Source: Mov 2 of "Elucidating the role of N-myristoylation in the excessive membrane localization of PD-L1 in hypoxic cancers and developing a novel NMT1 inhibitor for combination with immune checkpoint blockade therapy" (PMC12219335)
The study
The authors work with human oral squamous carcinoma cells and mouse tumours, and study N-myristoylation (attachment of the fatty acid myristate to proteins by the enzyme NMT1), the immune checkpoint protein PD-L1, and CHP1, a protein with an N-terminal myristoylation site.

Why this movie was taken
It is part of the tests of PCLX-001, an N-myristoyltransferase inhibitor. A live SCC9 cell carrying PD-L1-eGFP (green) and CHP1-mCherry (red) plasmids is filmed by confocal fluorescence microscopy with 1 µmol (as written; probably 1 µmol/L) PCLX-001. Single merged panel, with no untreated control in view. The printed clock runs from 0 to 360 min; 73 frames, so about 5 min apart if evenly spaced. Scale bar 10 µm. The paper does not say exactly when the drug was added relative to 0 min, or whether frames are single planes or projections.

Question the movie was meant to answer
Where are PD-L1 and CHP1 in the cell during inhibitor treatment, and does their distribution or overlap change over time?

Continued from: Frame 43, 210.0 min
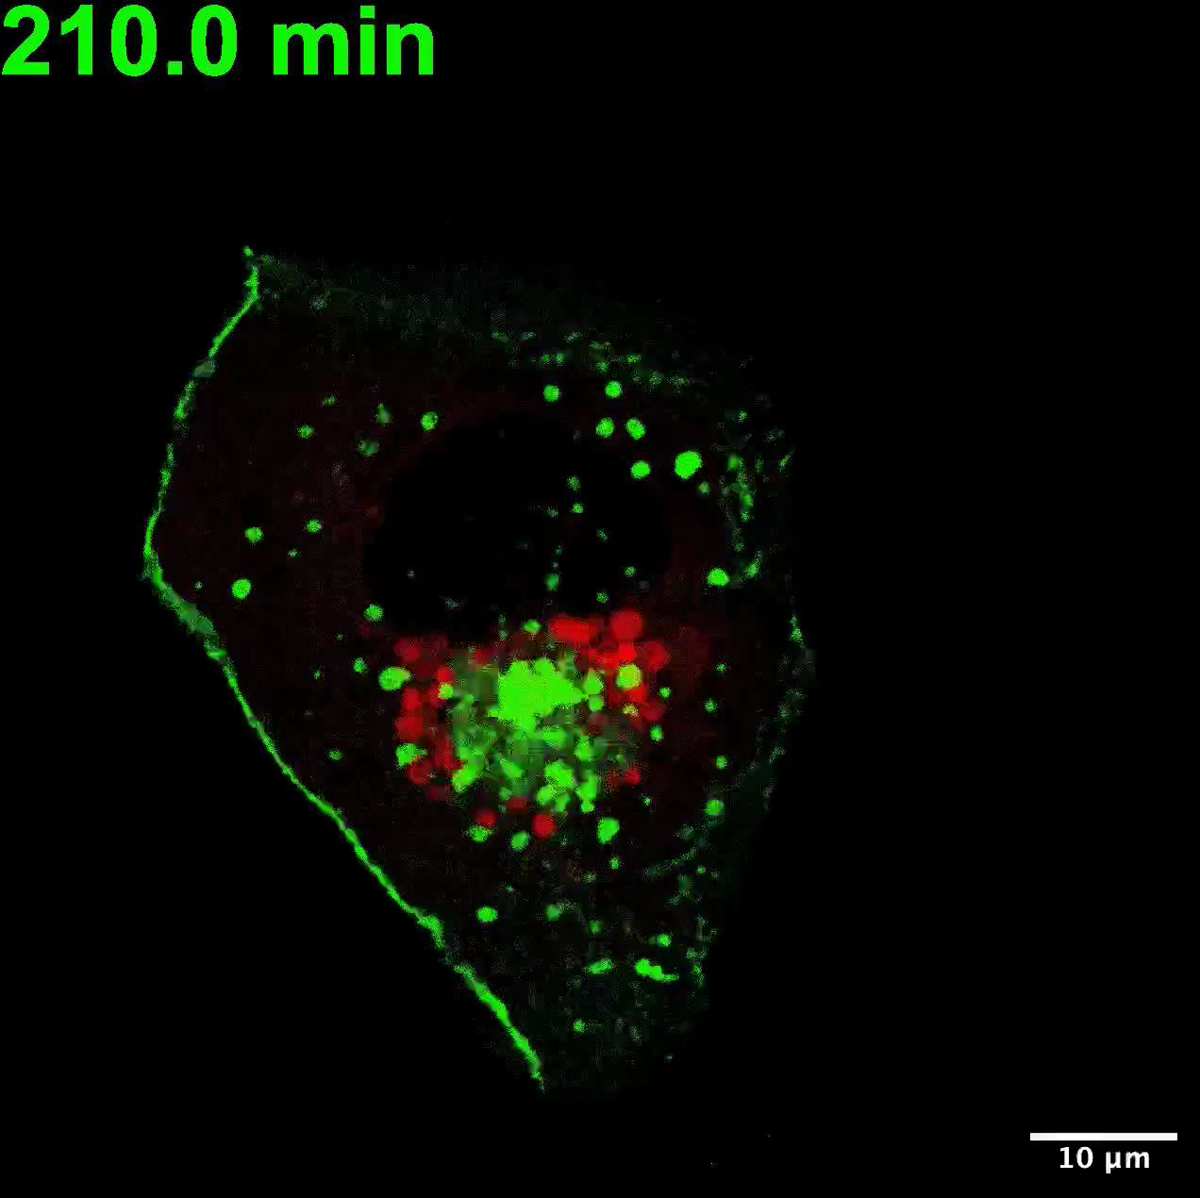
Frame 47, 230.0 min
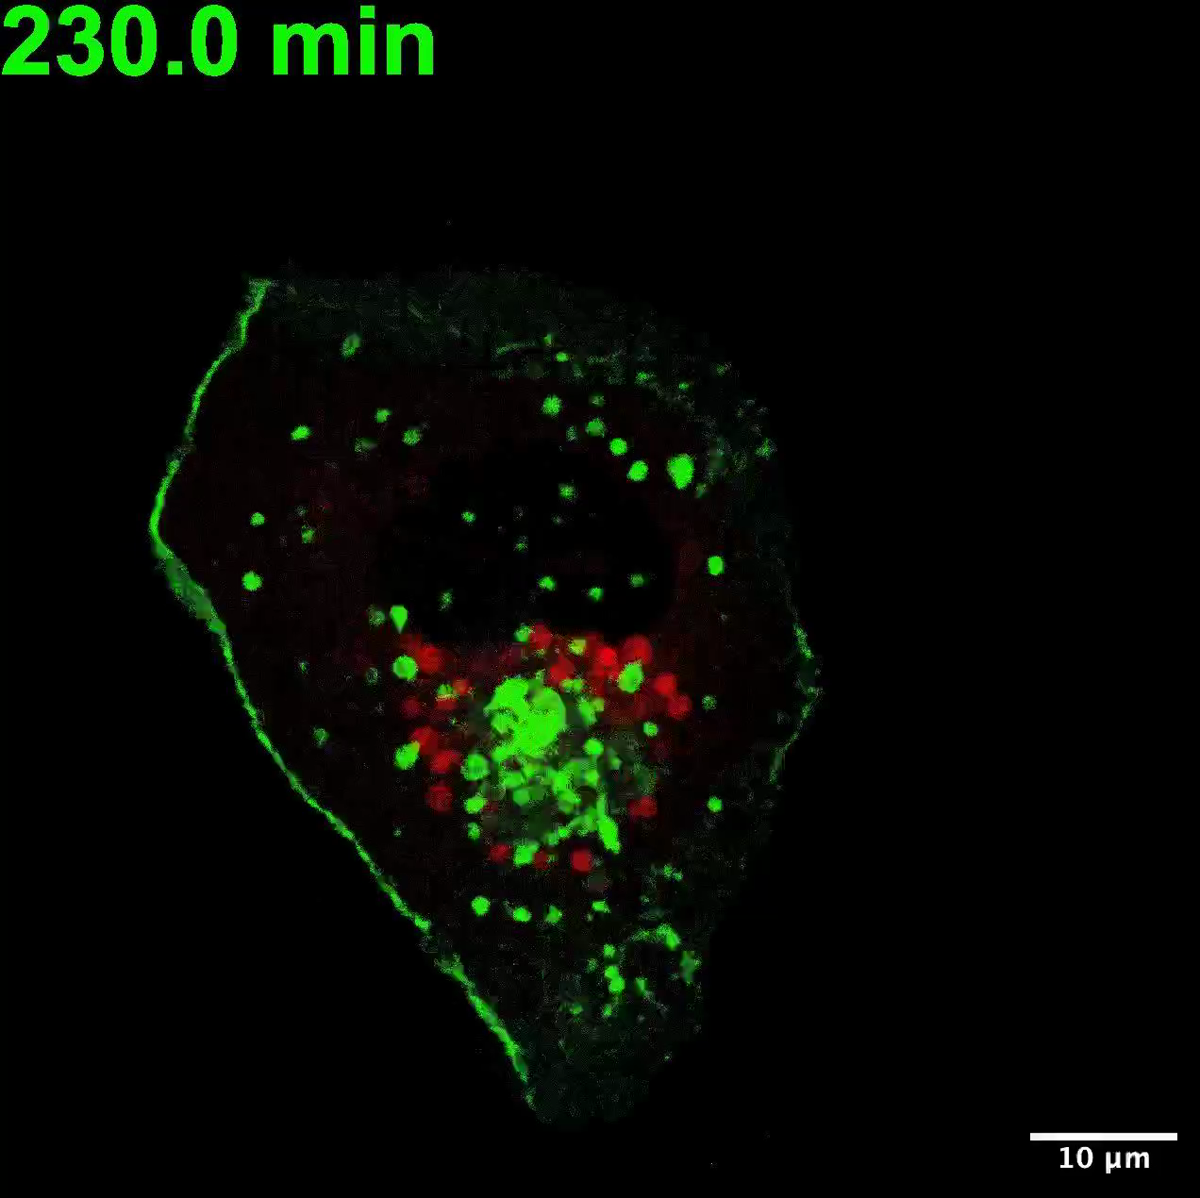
The cell shifts its nucleus, PD-L1 core and CHP1 rim together another 1 to 1.5 µm toward the narrow tip without mixing the two markers. The far corner draws in by a similar distance and the tip spreads forward about 2 µm, while several outlying PD-L1 carriers stay put. This argues against simple stage drift and suggests that shape change and cytoskeletal tension move the organelles.

The nuclear-side PD-L1 clump persists, rounding by 225 min and showing hollow outlines at 230 min, as packed, enlarged endosomes might. Near the retracting margin, a hollow PD-L1 vesicle seen from 215 min becomes clearer and larger, with PD-L1 on its limiting membrane. It could be a macropinosome or large endosome, but its uptake was not seen.

CHP1 bodies separate and spread into an arc along the nuclear edge. As they spread, the bright PD-L1 carrier in the larger group shows less CHP1, which favours overlap in depth over a truly shared compartment; another small mixed spot in the smaller group is fainter by 230 min. Neither surface PD-L1 nor CHP1 shows clear inhibitor-driven relocation.

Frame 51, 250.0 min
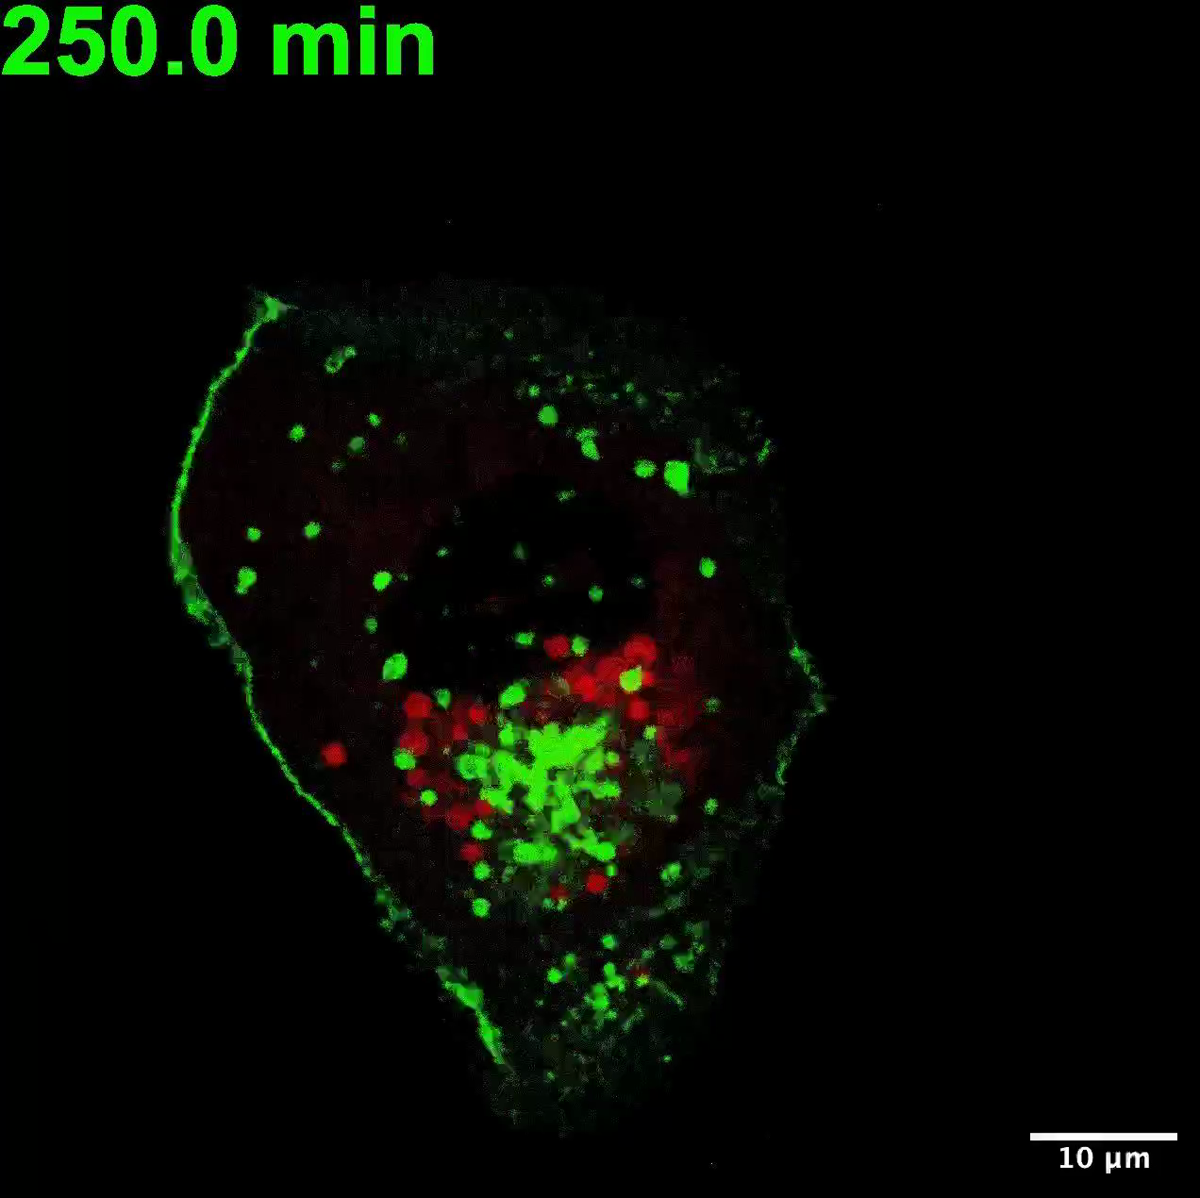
The cell keeps shifting its contents toward the narrow end: the PD-L1 core and the nucleus lie about 2 to 3 µm farther that way. The far corner and the margin beside the nucleus draw in by 1 to 1.5 µm, while nearby PD-L1 carriers and one just ahead of the core hold their places. This continues to favour cytoskeletal rearrangement over stage drift.

One CHP1 body leaves the smaller group after 240 min and travels steadily toward the long straight edge, ending about 5 µm from the cluster; kinesin-driven transport is likely. The nuclear-side PD-L1 clump opens into pieces at 240 min, then carriers repack into a broader, branched mass, again suggesting reversible docking. The bright PD-L1 carrier in the larger CHP1 group still shows CHP1, but its share rises and falls as neighbouring bodies shift against it, so overlap in depth remains as likely as sharing.

Near the tip, the PD-L1 edge frays into spots and thick patches as faint lamella spreads past it, probably ruffling, though focus could contribute. Elsewhere surface PD-L1 is strong, nearly unbroken along the margin beside the nucleus, with no clear inhibitor-driven relocation.

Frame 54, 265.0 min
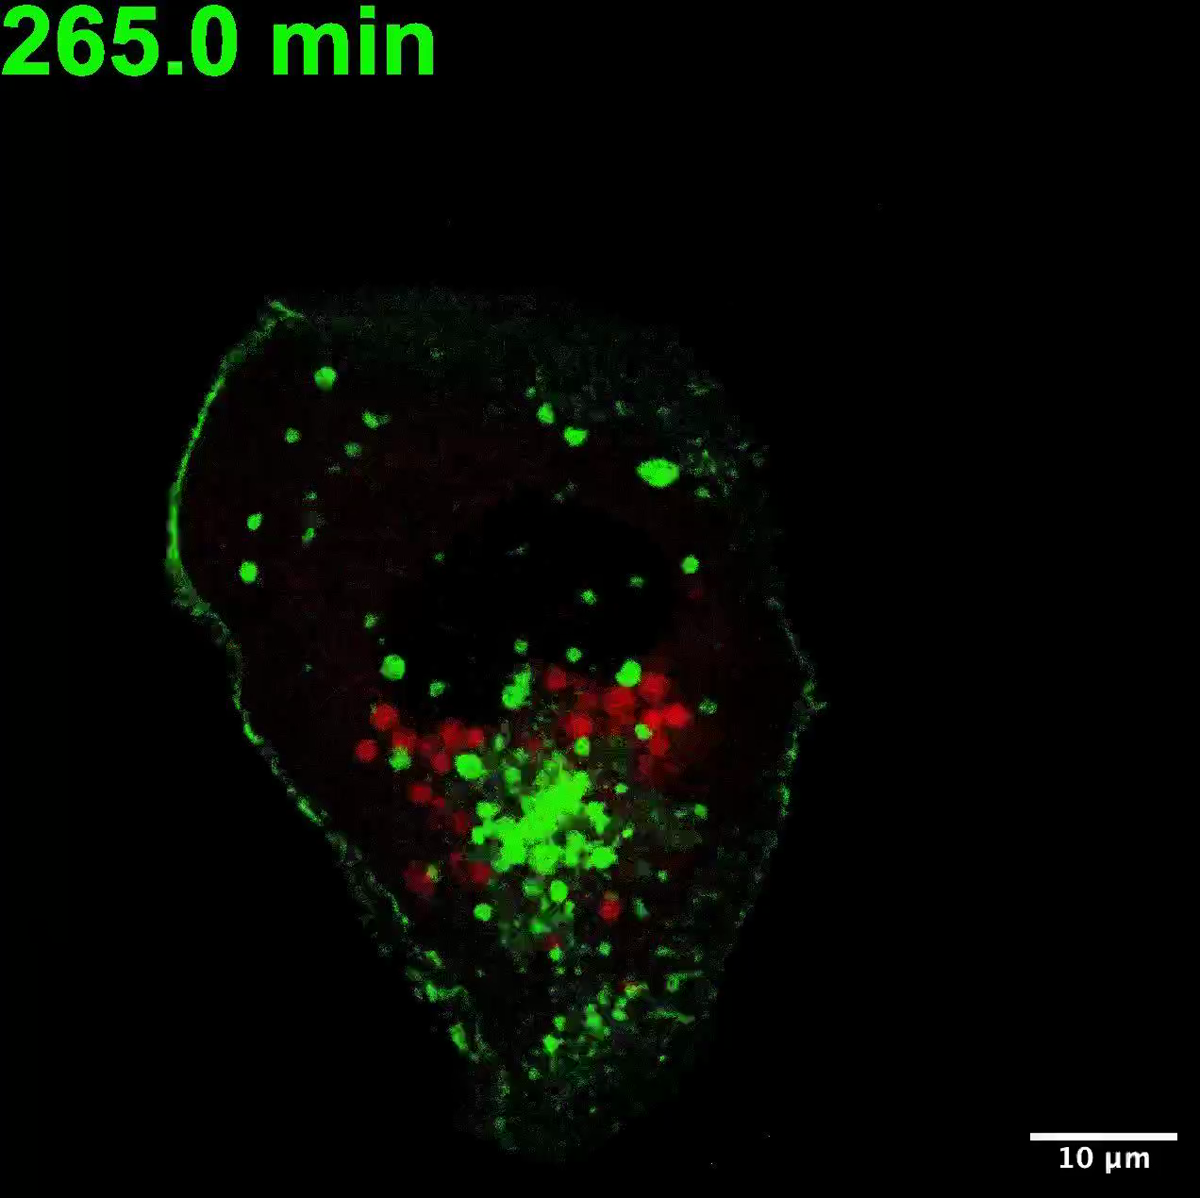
The cell appears to fuse two PD-L1 carriers while its core moves another 2 to 3 µm toward the advancing narrow tip. Beyond the nucleus, the large carrier and its smaller neighbour join by 255 to 260 min and form a single oval about 2.5 to 3 µm long by 265 min; the joined body covers about the area of both together, as fusion or close overlap would give. Near the far corner, a bright carrier sits against the hollow PD-L1 vesicle, and by 265 min only one filled, bright body is seen there, so the two have fused or now lie over each other.

The outlying CHP1 body moves about 5 µm toward the nuclear side by 255 min, then probably turns back and rejoins the smaller group, so its outward run was reversible. The bright PD-L1 carrier in the larger CHP1 group moves clear of it to the nuclear margin and is nearly pure PD-L1 by 265 min, which makes overlap in depth the better explanation for its earlier double labelling.

PD-L1 fragments along the long straight edge after 255 min while the margin beside the nucleus stays almost fully lined, and internal PD-L1 hardly changes. The loss is therefore local so far; thinning of that edge, focus or internalisation could cause it.

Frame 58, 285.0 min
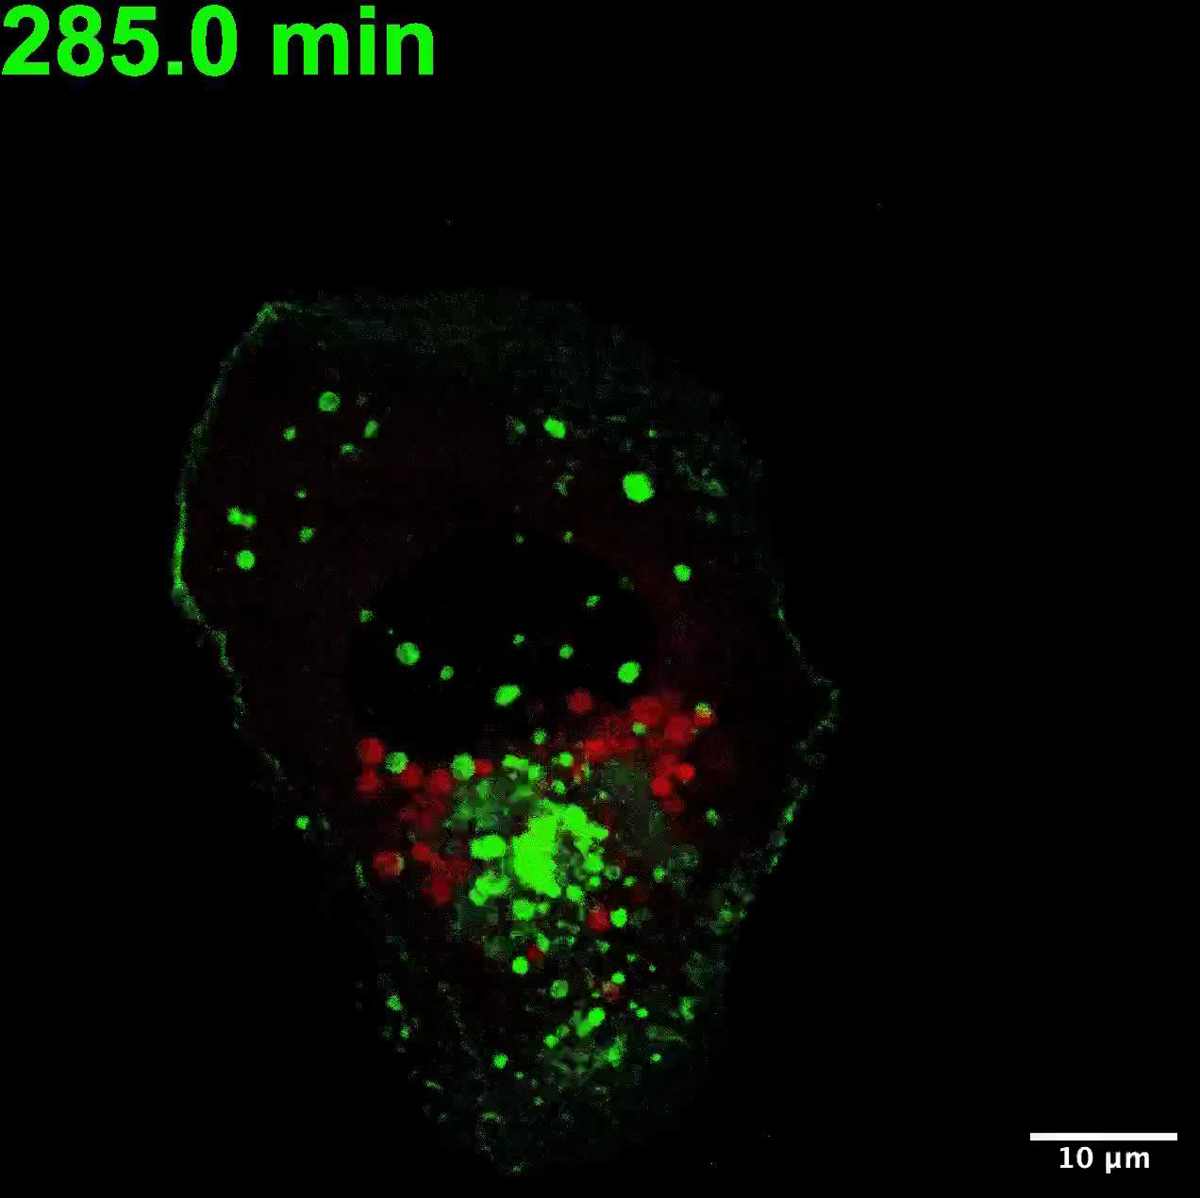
The cell condenses its PD-L1 carriers into a denser central clump as the core and nucleus shift about 2 µm farther toward the narrow tip. The clump is branched at 270 min, spreads sideways at 275 min and is compact by 285 min, while the Golgi-like meshwork stays visible around it. Beyond the nucleus, the joined carrier rounds up to about 2 µm and its area shrinks to that of the larger partner before contact, so fusion with later membrane loss, or simple overlap, both remain possible. Near the margin beside the nucleus, a carrier appears at 280 min and touches a neighbour by 285 min, so far only docking.

The far-corner body shows a dim centre in some frames, so part of the hollow vesicle is still there under or within the filled signal. One CHP1 body in the smaller group keeps a PD-L1 spot on its side throughout, perhaps a docked carrier; another meets PD-L1 at the larger group's outer edge by 285 min. Contacts remain few.

PD-L1 dims along the long straight edge and, from 270 min, also along the margin beside the nucleus. Signal near the cell edge is about half that at 250 min while internal PD-L1 has fallen only slightly. The opposite corner pushes out about 1.5 µm, so focus, remodelling or internalisation remain possible.

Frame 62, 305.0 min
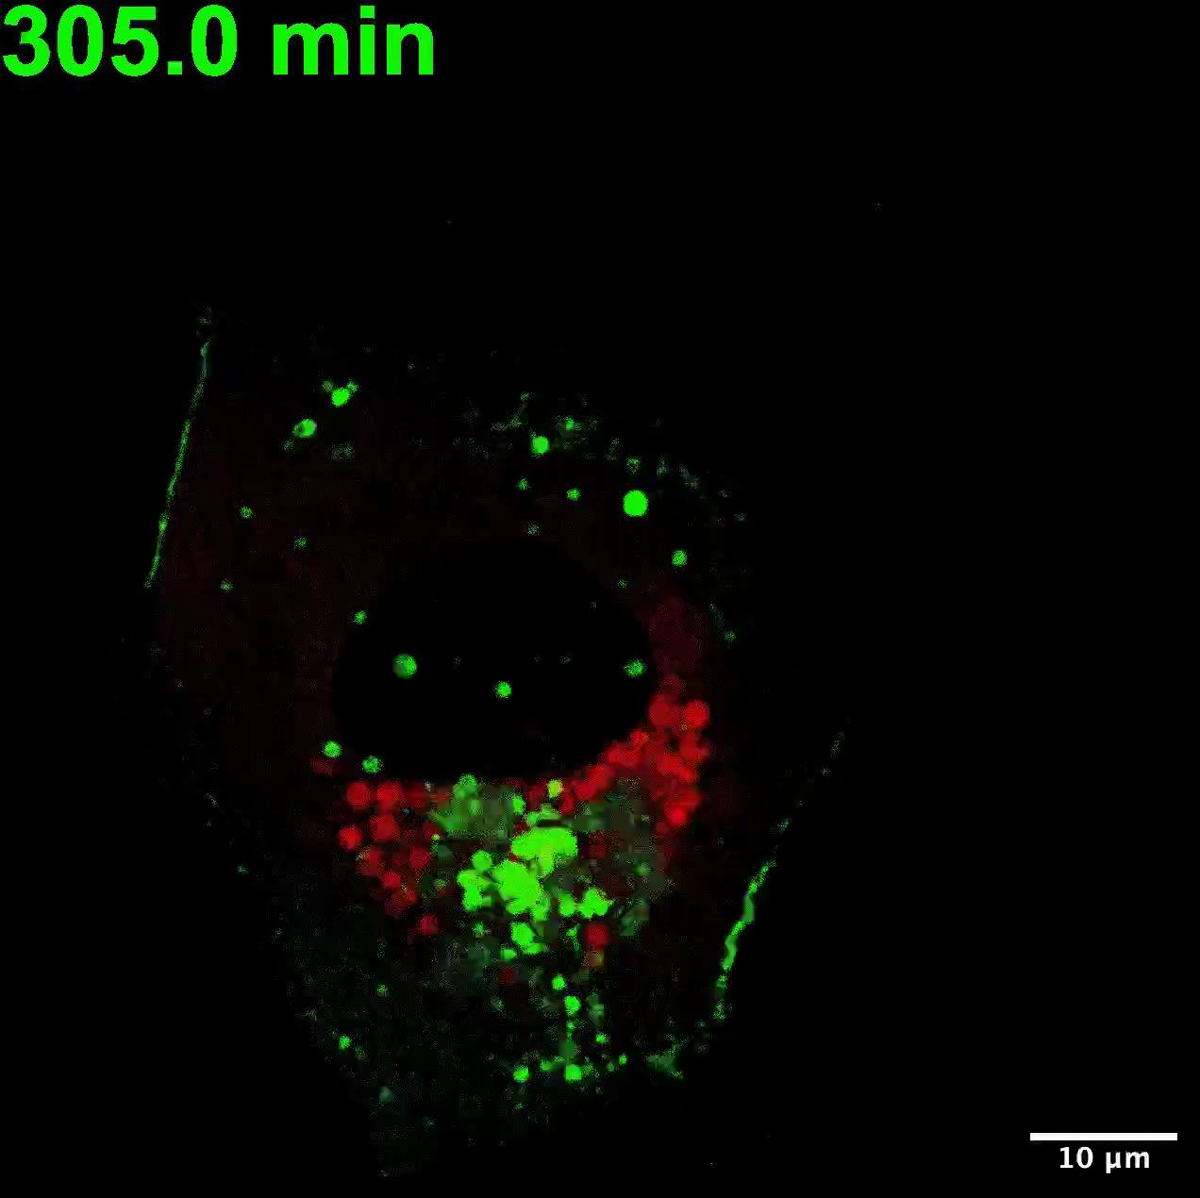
The cell redirects its spreading: the long straight edge pushes outward by about 4 to 5 µm while the narrow tip swings toward that side and draws in on the other. PD-L1 is nearly absent as a line along the spreading edge but forms a continuous, then thicker, line on the opposite margin from 290 min, and briefly relines the margin beside the nucleus at 290 to 295 min. Thin lamella and a taller or folded margin could explain this contrast, so local loss from the spreading edge need not be internalisation.

The core's advance slows, and its PD-L1 clump branches at 300 min, then resolves into two packed masses by 305 min. Beyond the nucleus, the joined carrier stays single and round at about the size its larger partner had alone. Near the far corner, two touching bodies are distinct again at 290 min, weakening the case that carriers fused there.

CHP1 bodies hug the nuclear margin in two tighter, brighter groups as total PD-L1 falls by nearly a fifth. A lower focal plane could contribute to both, since fewer PD-L1 puncta overlie the nucleus. One small body on the tip side carries both signals throughout, so limited sharing persists. The PD-L1 spot at the larger group's edge lasts to 300 min but is lost by 305, without spreading overlap that would suggest inhibitor-driven relocation.

